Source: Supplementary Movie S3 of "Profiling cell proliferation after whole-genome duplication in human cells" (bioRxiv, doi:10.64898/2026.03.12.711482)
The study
The authors make human colorectal HCT116 cells double their whole genome (WGD) by blocking cytokinesis, film them for about 6 days, and trace individual cells and their descendants, noting cell fates and mitotic patterns.

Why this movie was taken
It is one of three whole-view movies (S1-3), one per independent experiment, of WGD-induced cells in a chambered cover glass. Cells were arrested in mitosis with nocodazole (4 h), shaken off, given cytochalasin B for 2 h, washed and seeded; imaging began 12.5 or 13 h after WGD induction. Cells stably express histone H2B-mCherry, which marks interphase nuclei and mitotic chromosomes (apparently the magenta; the grey appears to be transmitted light, though the paper does not state the colours). It is a single stitched view, 1 cm × 1 cm, from a ×20 objective; the regular grid of light and dark comes from tiling. One frame every 2 h; no clock or scale bar is visible.

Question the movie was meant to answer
What becomes of individual WGD-induced cells and their descendants over several days, and how do outcomes compare across the well?

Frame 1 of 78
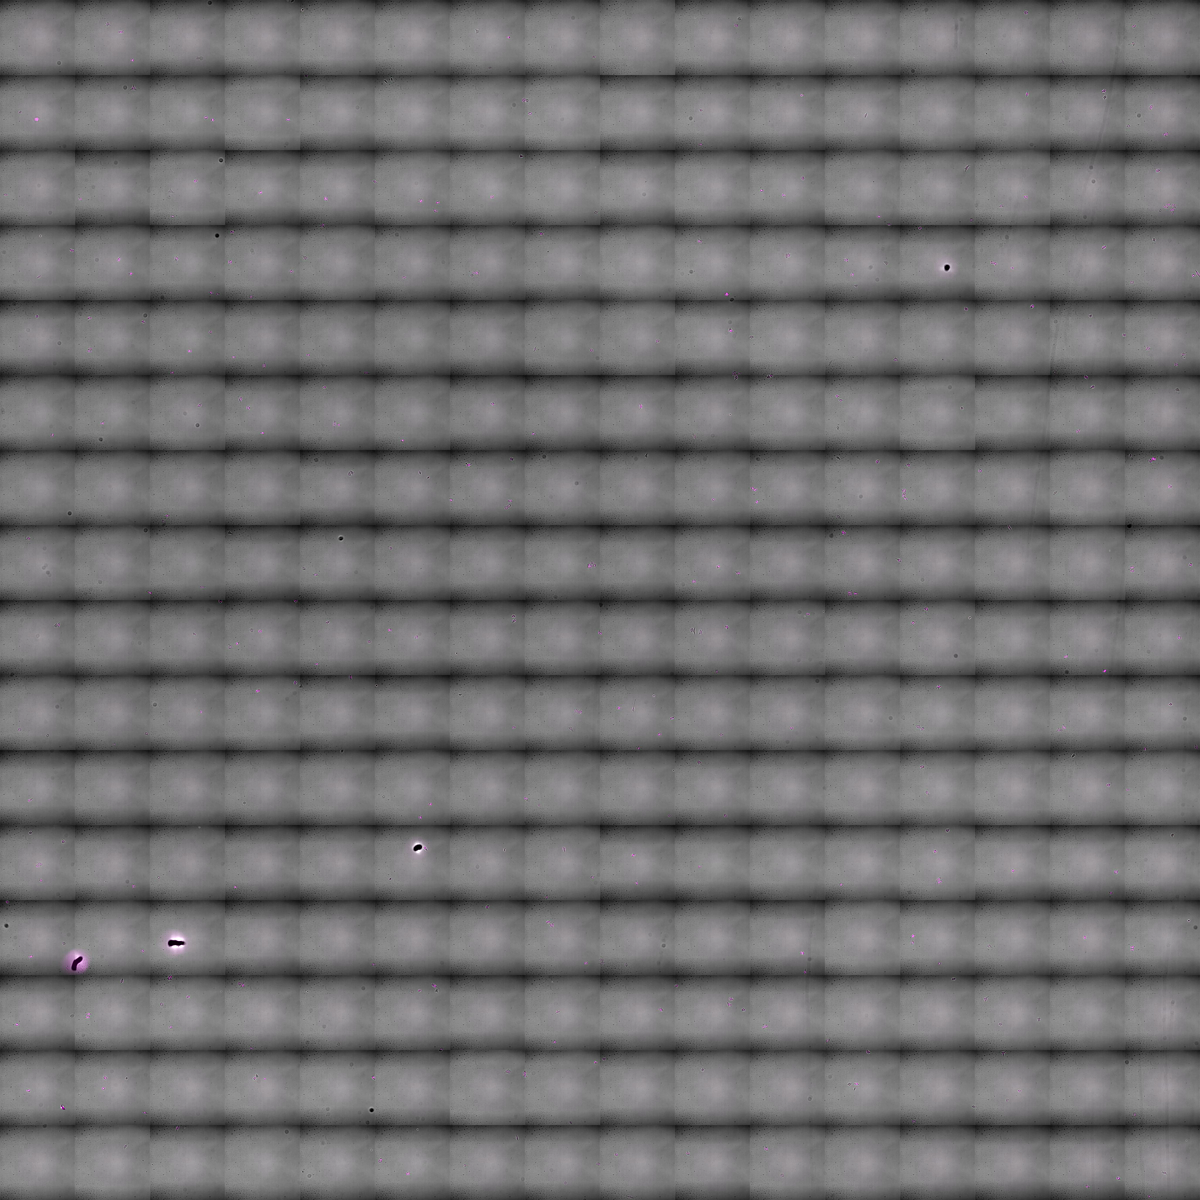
Each cell here is a human HCT116 cell, normally near-diploid, that was pushed into whole-genome duplication. Nocodazole removed spindle microtubules and held cells in mitosis. After shake-off, cytochalasin B blocked the actin-driven contractile ring, so cells could exit mitosis with duplicated chromosomes but without splitting. Such a cell keeps roughly twice the DNA, often in two nuclei, and inherits twice the usual number of centrosomes. Those extra centrosomes can make the next spindle multipolar, scattering chromosomes unevenly among daughters, whereas clustering them into two poles allows a more orderly division. In earlier work on HCT116 cells made binucleate with cytochalasin B, about 91% entered mitosis and about 29% divided multipolarly (PMC3208627). HCT116 cells retain functional p53, which can arrest or kill cells after such errors. The experiment asks which founders arrest, die or build lasting lineages.

At 12.5 or 13 h after induction, the founders are probably mostly in their first interphase as doubled cells. H2B-mCherry marks roughly 300 small spots of chromatin scattered across the well, nearly all single or paired; the largest group, near the upper right edge, has about five. That sparseness lets many descendants be traced to one founder. Nuclei are only one or two picture elements across, so nuclear number and ploidy can rarely be read; doubling rests on the treatment, and some cells may have escaped it.

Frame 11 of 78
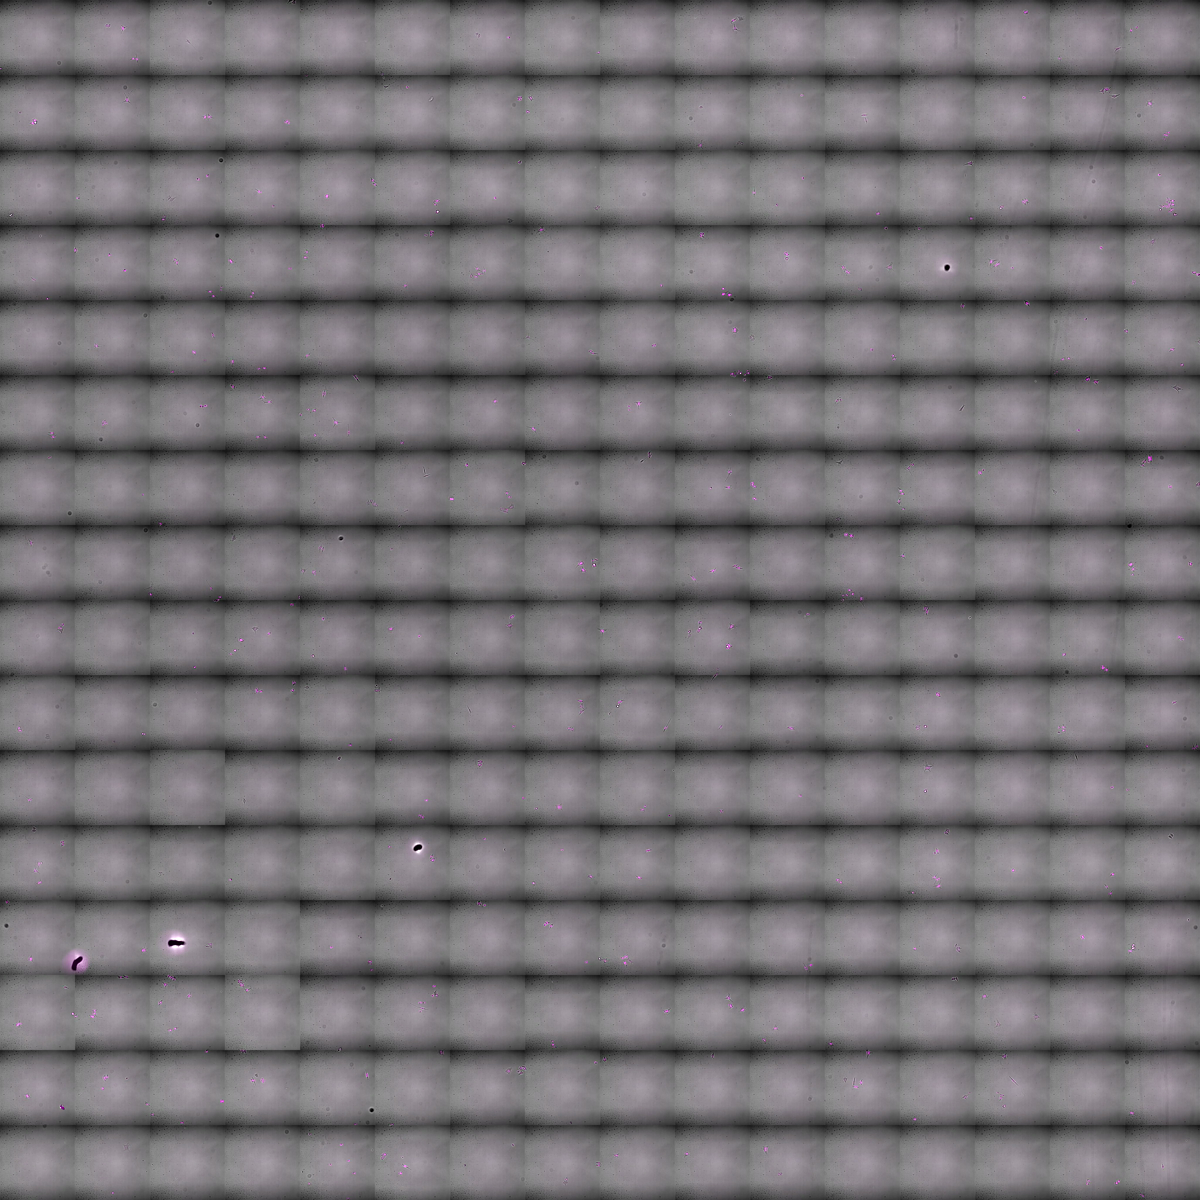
Founders are going through their first division as doubled cells, and some may have begun a second round. About 20 h have passed, close to one HCT116 cell cycle. H2B-mCherry spots rise about 1.4-fold, and several places that held one or two now hold small, loose groups. The rise is spread over the whole interval and is steeper in its second half, which suggests that the founders' initial mitotic synchrony has loosened.

One founder in the upper half, right of centre and above the middle, appears to divide three ways. It rounds up into a compact bright cell about 17 h after induction, as cells do in mitosis, and within the next 2 to 4 h three separate spots stand in its place and move apart. That is what a tripolar spindle built on extra centrosomes would give, so group size alone does not count divisions. The spindle itself is not visible, and a bipolar division leaving one binucleate daughter is possible, though the three spots keep separating.

Elsewhere spots remain isolated; those cells may be delayed, arrested or survivors of lost siblings. The signal haze between cells also rose, so some of the brightening need not mean new nuclei or more histone per cell.

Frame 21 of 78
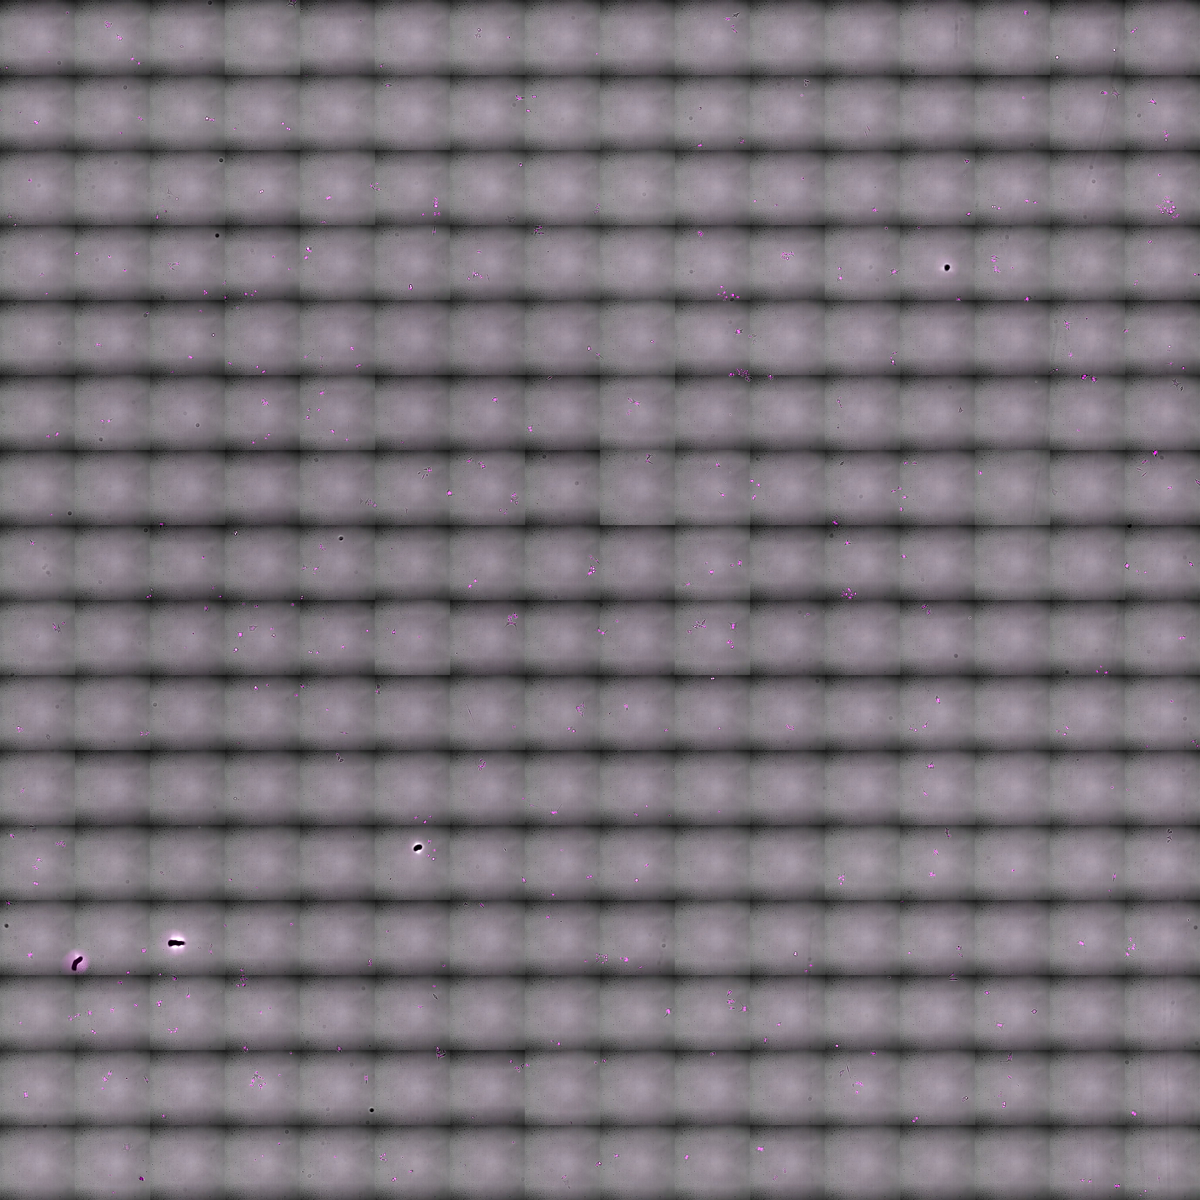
The lineages are beginning to diverge: some founders' descendants are building local colonies while much of the well stays sparse. By about 53 h after induction, H2B-mCherry marks a denser cluster near the upper right edge, where only a small group stood 20 h earlier, and a few smaller groups elsewhere have filled in. Other sites still hold single spots or pairs. The clusters thicken gradually, with no well-wide burst, as expected if cells now divide out of step.

Successive divisions with daughters staying close best explain the clusters, and E-cadherin adhesion probably helps hold these epithelial cells together. Founders that started side by side could also merge into one cluster, so the largest need not be a single clone. Sparse sites may reflect p53-dependent arrest, long cycles, or deaths after faulty chromosome segregation that cancel out divisions. This view cannot separate these, and bright compact spots could be mitotic or dying cells.

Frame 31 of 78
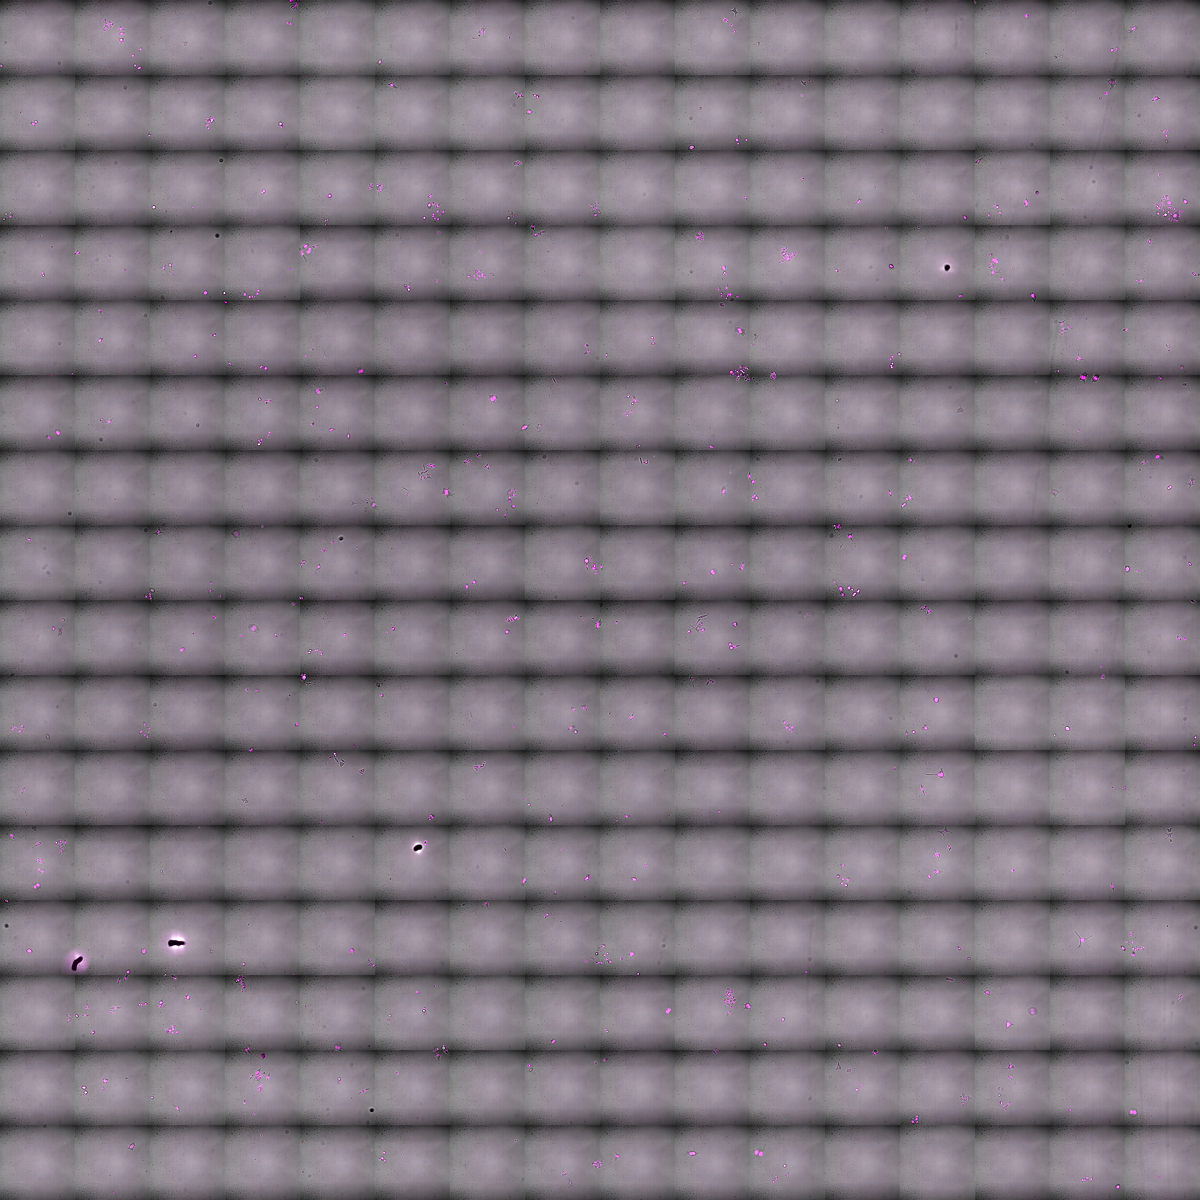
More lineages are now expanding, so colony growth is no longer limited to a few places, but it remains very uneven about 73 h after induction. Sites with five or more H2B-mCherry spots rise from about 9 to 23 in these 20 h, including ones at the upper left and lower centre, where earlier there were a few spots. The cluster near the upper right edge spreads over about 40% more ground and goes from roughly 12 to 20 resolved spots. These changes build gradually, which fits descendants dividing out of step.

Some groups rearrange instead of simply filling in: a compact group right of centre, near mid-height, loosens into a short row without an obvious large gain. Cell crawling probably contributes, so adhesion is not holding every family tightly together, and some lineages may be mixing.

Most sites still hold only isolated spots or pairs, and a few earlier groups look thinner. Death, dispersal or dimming could explain the thinning. Uneven chromosome inheritance followed by p53-dependent arrest or death could keep such families small, but this view cannot show it.

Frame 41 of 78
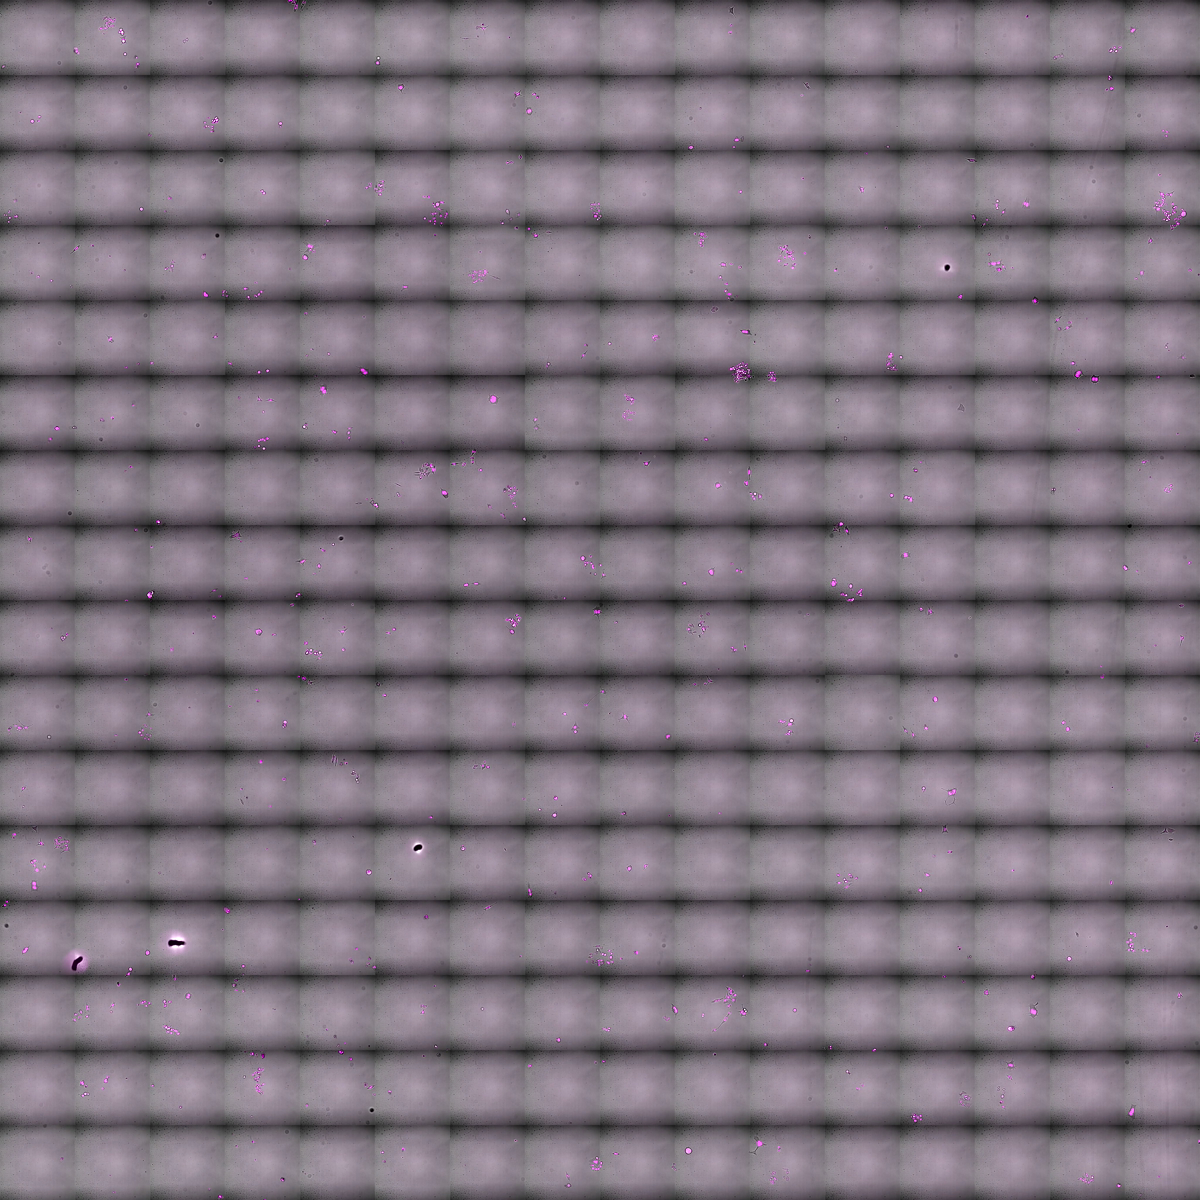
The gap between expanding and stalled families is widening, about 93 h after induction. H2B-mCherry marks a broader cluster near the upper right edge, which keeps growing. Two groups in the upper half, right of centre, also fill in gradually, one tightly packed and the other more open. Continued out-of-step division best explains this, with tight or loose packing reflecting how strongly daughters adhere or crawl.

Farther right, a bright pair still comprises two cells. It has done so in every frame since the start, about 80 h, while each nucleus has become larger and brighter; these cells are probably arrested in interphase or cycling extremely slowly. They are not alone. About twenty isolated cells now have very large, bright nuclei, none of which stood out in the first frame. Many of these nuclei are two-lobed or doubled, and the cells are spread, some with long thin processes, so most are enlarged attached cells and not rounded mitotic ones. Growth without division, perhaps with further DNA replication, would produce them, although their DNA content is not measured.

Losses also shape the outcome: one bright, rounded cell beside a small group right of centre disappears within 2 h while the group remains and a neighbour crawls aside. Death with detachment is likely.

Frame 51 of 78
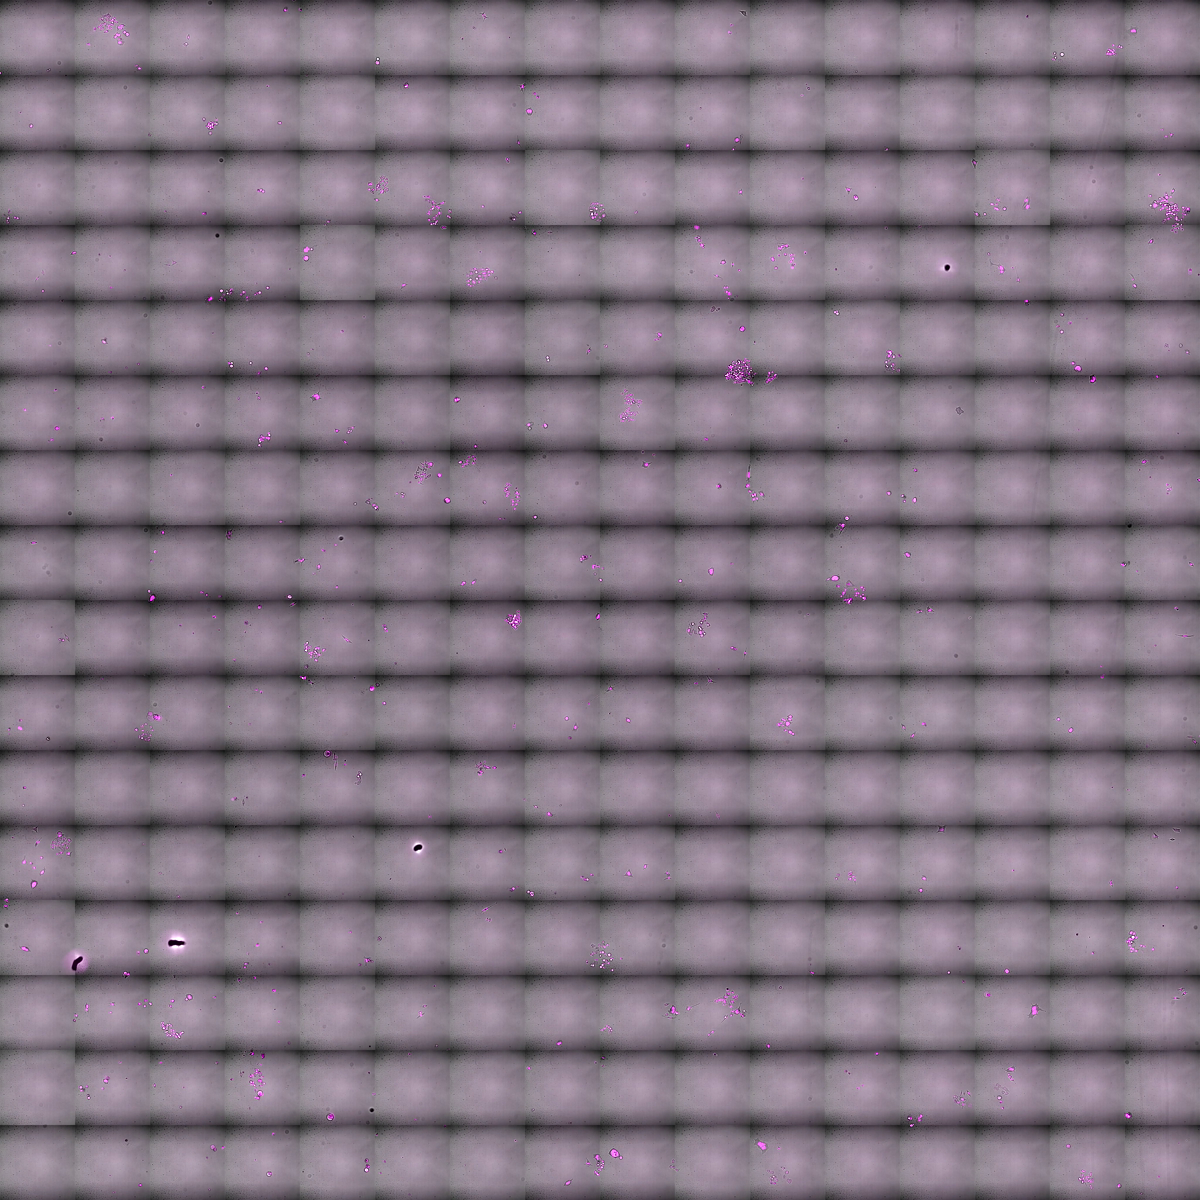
The expanding families keep proliferating while isolated bright cells increasingly stall or die, about 113 h after induction. H2B-mCherry shows more nuclei in the compact colony right of centre in the upper half and in the upper-right colony. Several smaller families fill in gradually too, including one at the upper left edge and a tight group near the centre. Continued out-of-step division best explains this, so these descendants have probably settled into workable mitoses, although their ploidy is unknown. The more open group noted earlier now looks looser without clear gain; crawling or losses may offset divisions.

The bright pair on the right still comprises two cells, now about 100 h after the first frame, which strengthens the case for arrest. In the upper left half, one large isolated cell with a two-lobed nucleus loses its spread shape and its H2B signal condenses. Two hours later it is gone from its place, and a rounded, fragmented body lies beside a spread neighbour about 0.4 mm away; 2 h after that the body is gone and the neighbour remains. Condensation, break-up and loss suggest apoptosis, with the corpse drifting free before it disappeared. Another of the largest isolated cells, farther toward the centre, also shrinks abruptly and leaves its long-held place. A few remaining isolated nuclei are very large, suggesting growth without successful division.

